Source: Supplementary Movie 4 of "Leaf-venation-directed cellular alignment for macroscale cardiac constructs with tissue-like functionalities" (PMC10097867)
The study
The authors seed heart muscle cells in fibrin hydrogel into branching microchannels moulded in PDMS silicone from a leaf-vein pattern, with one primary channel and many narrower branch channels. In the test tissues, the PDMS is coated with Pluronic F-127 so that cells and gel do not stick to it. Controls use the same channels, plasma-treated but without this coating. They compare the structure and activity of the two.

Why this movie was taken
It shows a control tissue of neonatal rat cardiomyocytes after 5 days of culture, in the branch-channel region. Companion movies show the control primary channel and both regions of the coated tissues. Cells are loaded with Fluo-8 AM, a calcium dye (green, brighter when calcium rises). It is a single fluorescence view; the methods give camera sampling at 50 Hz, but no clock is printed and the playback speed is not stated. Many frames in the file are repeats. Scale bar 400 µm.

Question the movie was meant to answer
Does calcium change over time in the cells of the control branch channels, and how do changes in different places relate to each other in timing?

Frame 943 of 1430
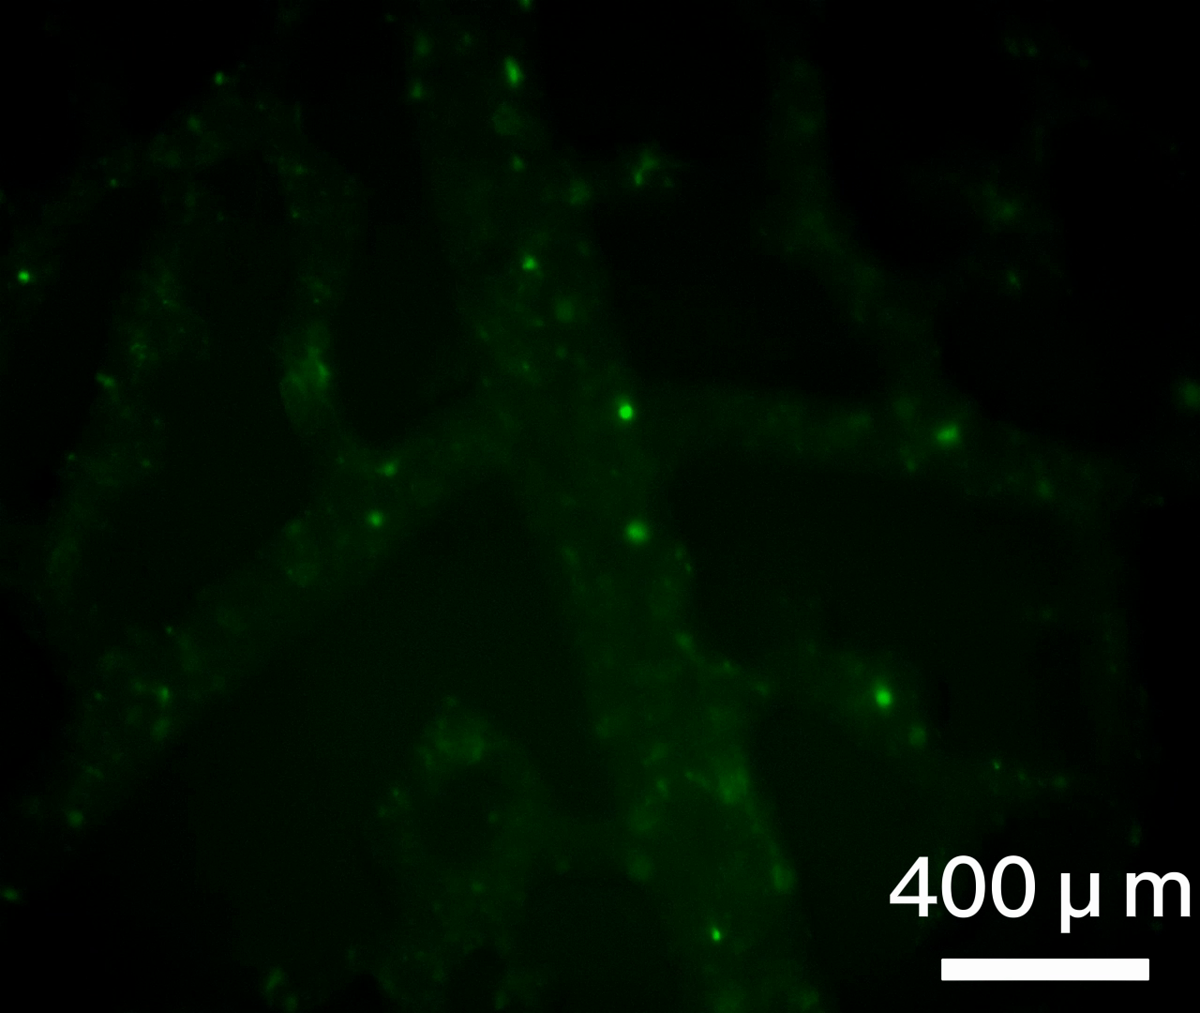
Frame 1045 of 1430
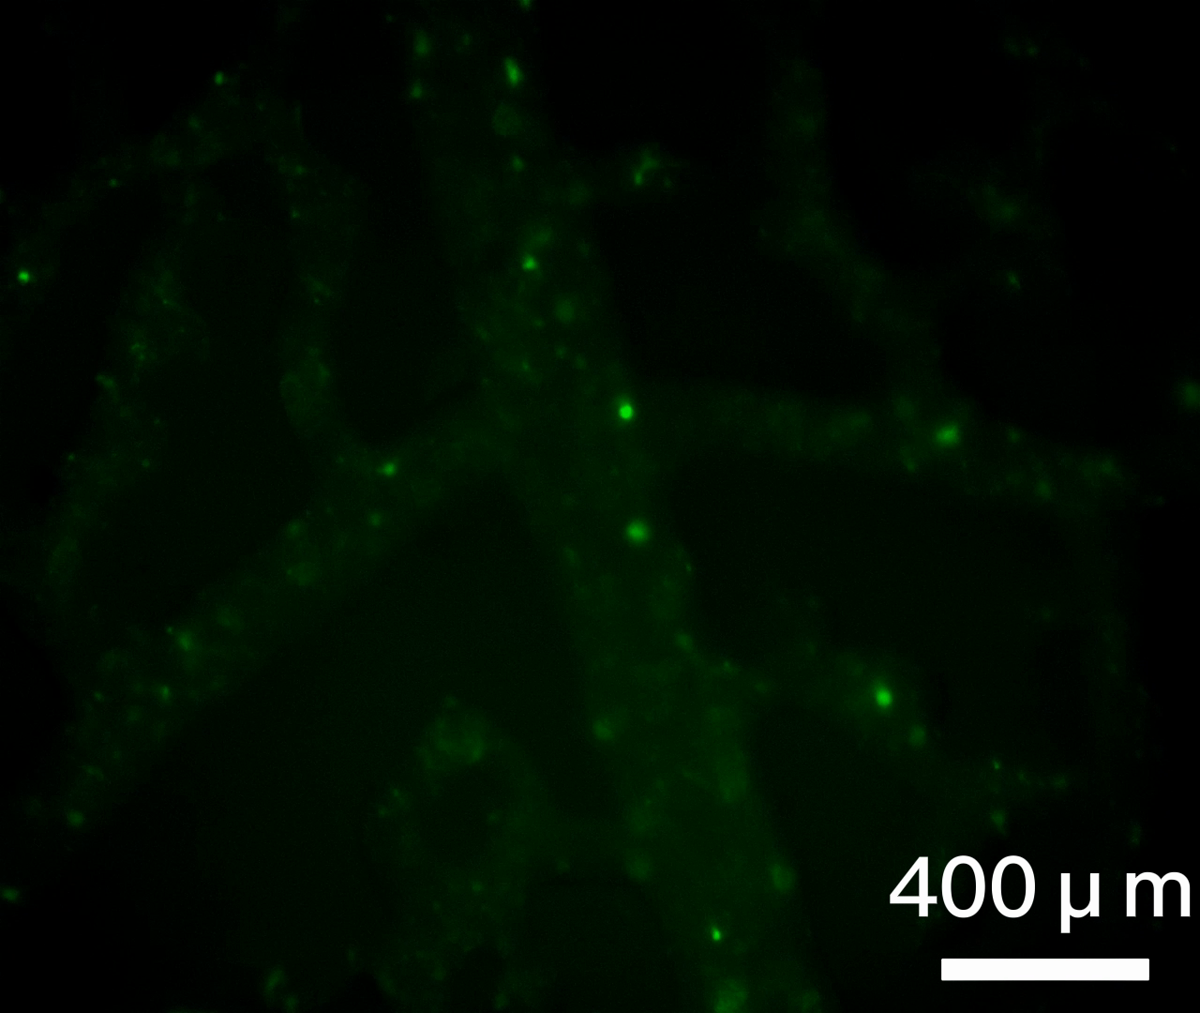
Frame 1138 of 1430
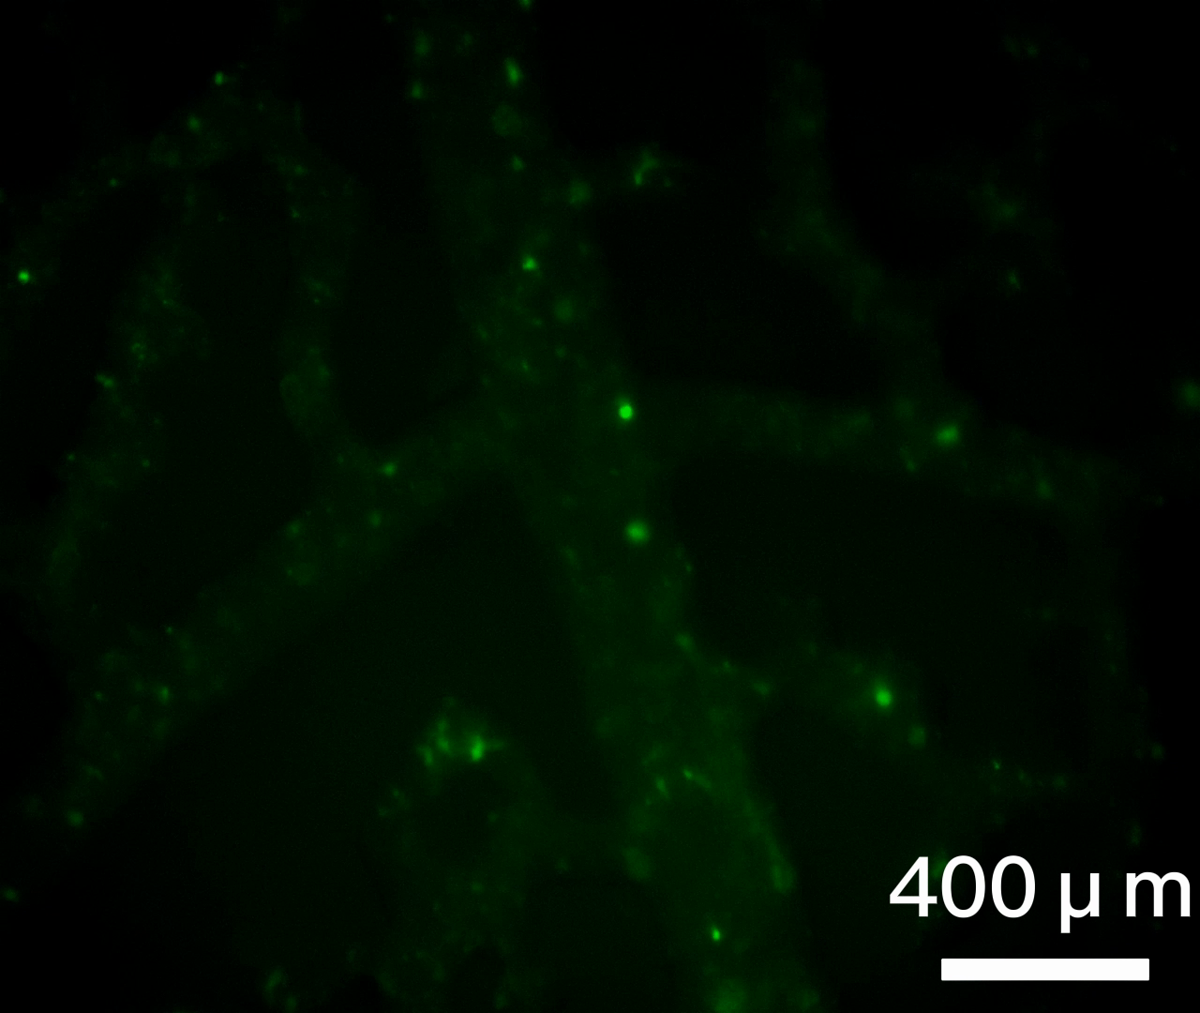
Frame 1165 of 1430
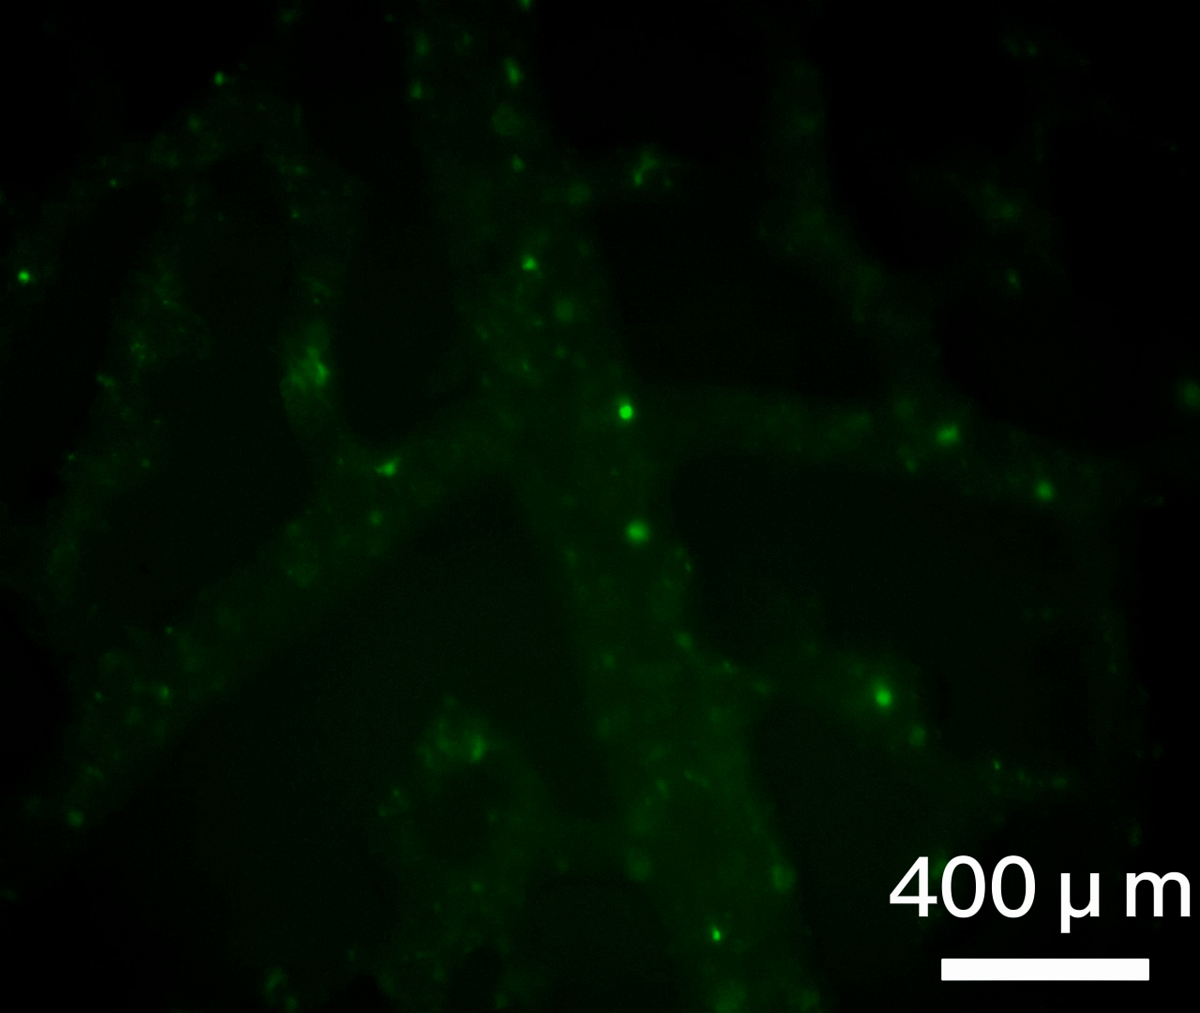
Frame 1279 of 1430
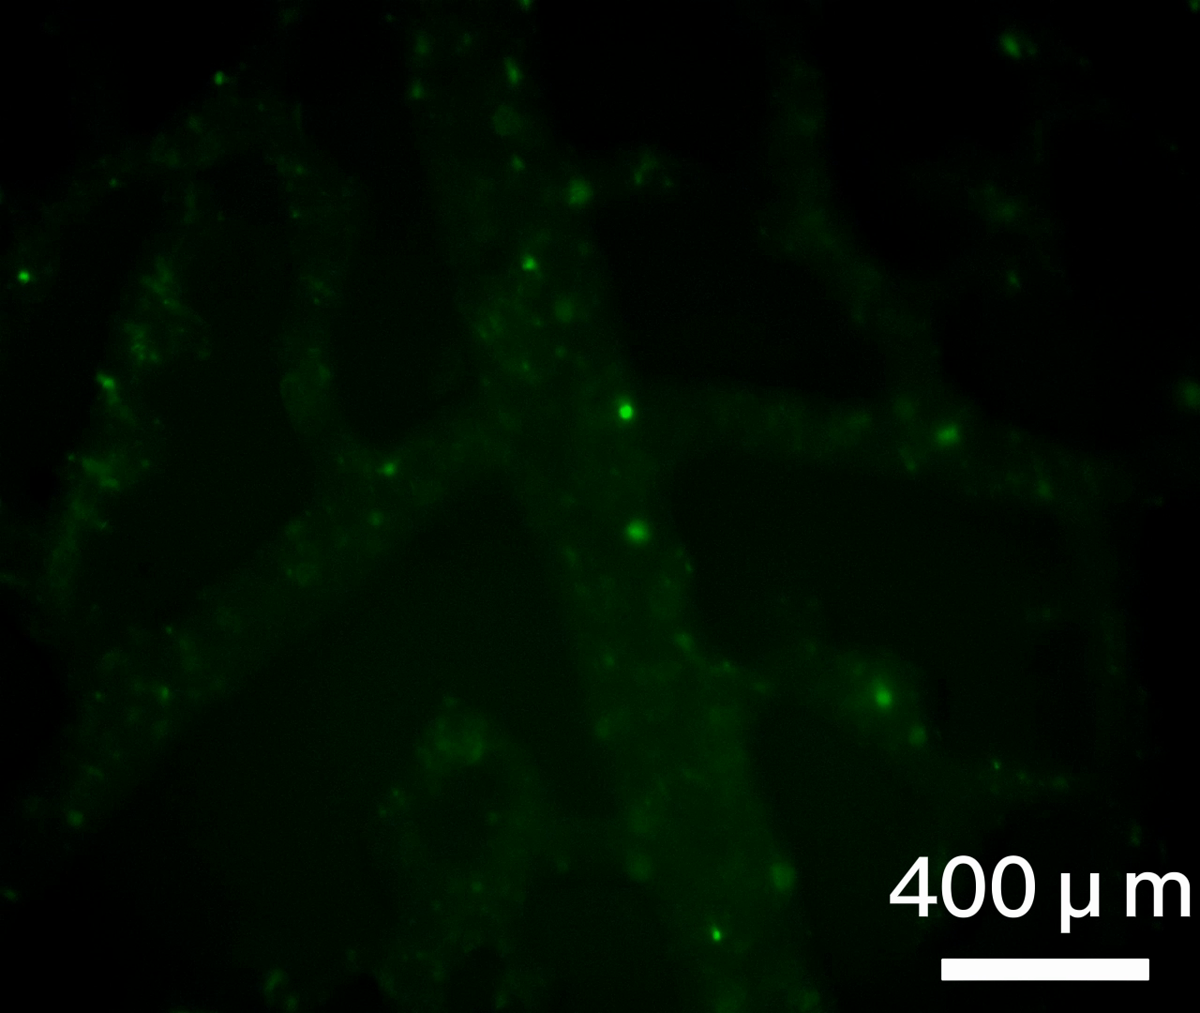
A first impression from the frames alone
Two distant sites appear to fall into step late in the movie and stay there for three rounds. Seen: the outer-left island and the side-branch mouth cell are both raised at 894, 1097 and 1279. The last two intervals look alike in both (about 203, then 182 frames). Earlier they were out of step: the mouth cell was up near 265 and 447-472, the island near 322 and 544. The notes treated these matches one by one and did not connect them. Known: coupled oscillators can lock after drifting. Inference: weak long-range coupling through thin or out-of-focus cells, mechanical pull through gel stuck to the walls, or two pacers whose periods happen to converge. No wave is visible between them. The contact sheets are about 41 frames apart, so the matched intervals are only approximate.

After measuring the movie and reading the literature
Two distant heart-cell sites briefly coincide, probably by chance
In a poorly connected heart-cell tissue, two spots about 1 mm apart flash at nearly the same moment three times late in the movie, but the gap between them shrinks each time and unlinked timers often give such a run, so coupling is not shown, although so few beats cannot rule it out.

The test that matters most cannot be run: the movie ends before the next island beat, and nobody paced a site or cut the path. With three coinciding beats, coupling can be neither shown nor excluded.

What is seen. In this control tissue an island in the outer-left branch and a cell at a side-branch mouth, about 1 mm apart, flash with calcium. After removing repeats the file holds 200 images. The mouth cell beats seven times and the island five; 3 of 5 island beats fall within 2.75 images of a mouth beat, all late, as the first reader reported. They do not hold a fixed phase: the island trails by 2.7, then 1.9, then 0 images, because its last intervals are shorter. At a one-image tolerance only one beat matches.

Is chance enough? For this pair, shuffled intervals give as long a run in 12% of trials. Among 165 distant pairs of site groups three had such a run, where 2.5 are expected. Island and mouth show no phase clustering (p=0.90). The island also matched a third cell for three beats, and that run broke by eight images. In contrast, an adjoining pair matched 6 of 6 beats with nearly constant lag.

What speaks against this reading. The run test is weak: a pull strong enough to halve each lag yields such a run 46% of the time, chance 11%. Long-range synchrony does occur in control tissue: 19 of 40 sites in the control primary channel fire together, up to 1.9 mm apart, so the paper's word 'asynchronous' is too broad there. In the present movie, two upper-right sites about 680 um apart fire together 9 of 9 times, although their regular rhythm defeats the surrogates. Two central-channel cells are up near all three joint beats, without significant phase relation, and the jointly active area is unusually large, partly by selection. The island does not visibly shift at mouth beats, but the reverse test is barely sensitive.

The paper calls control tissues asynchronous, shows the least connexin-43 in control branches, and plots a region fitting the mouth cell, not the island. The nearest opened paper describes one spheroid's phase overtaking another before mechanical contact; nothing new is established beyond that.

Inference: two unequal pacemakers drifting through coincidence, about 83%; electrical coupling 11%, mechanical 4%. These concern one pair in one tissue. A longer record, or pacing one site, would decide.

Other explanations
Weak electrical coupling, direct or relayed (about 11%). For: points (a)-(d); upper-right sites (856,420) and (797,70), about 680 um apart, fire together 9 of 9 times within 0.54 image, and both lose their large beats after about image 58. Caveat: those trains are so regular that shuffling cannot prove their link (p=0.66 in the run test; 0.06 in the phase test). Two central-channel cells, (490,325) and (685,645), are up near all three joint beats; both also beat between them, and phase tests give p=0.11-0.13 and 0.12. Against: the drifting lag; the branch site (310,368) fires at 131.5 and 161.4, out of step.
Mechanical pull through gel (about 4%). For: shown between spheroids sharing a plate. Against: island shift 0.21 px at its own beats (null 95% 0.13), 0.10 px at mouth beats (null 0.15). Mouth region 0.039 px at island beats (null 0.048), but its own beats only just pass (0.053 against 0.049), so that half is insensitive.
Common drive, e.g. light or temperature (about 1%): mouth and island fire apart in the first half, and most sites do not join.
Frame-repeat or splice artefact (about 1%): repeats are even and match the three companions.

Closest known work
Nearest opened: PMC8313529: before contact two human cardiac spheroids beat independently and the faster repeatedly overtakes the other's phase; compression then synchronises them. Same: unequal oscillators passing through coincidence. Different: cell type, no channels, and the overtaking is complete there. What is left as new here: nothing established, only one more short coincidence.
PMC10097867 (source, opened): asynchrony stated for this tissue; no pair analysis.
PMC3123623 (opened): embryonic mouse cardiomyocytes joined by a fibroblast lose and regain synchrony. Differs: a built physical link and long records.
PMC517946 (opened): two rat myocytes synchronise about 90 min after contact, one stopping first.
PMC8178324 (opened): isolated cells have widely scattered intervals.
PMC5797104 (search result only): theory of mechanical entrainment.

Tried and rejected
Fixed-lag locking: lags drift. Relay through the x310 branch: out of step. Island pulled by mouth beats: no shift above null. Subthreshold calcium: island change +0.02 to -0.20 after four early mouth beats, against about +1.8 to +1.9 at its own. Phase reset of the mouth: interval 28.95 and 29.04 with an early island beat in each, inside its earlier 26.0-31.1 range; not informative with two intervals. Central-channel relay: suggestive, not significant. One positive-control and power script returned nothing and was rerun. Not possible here: pacing one site, cutting the path, a longer record.

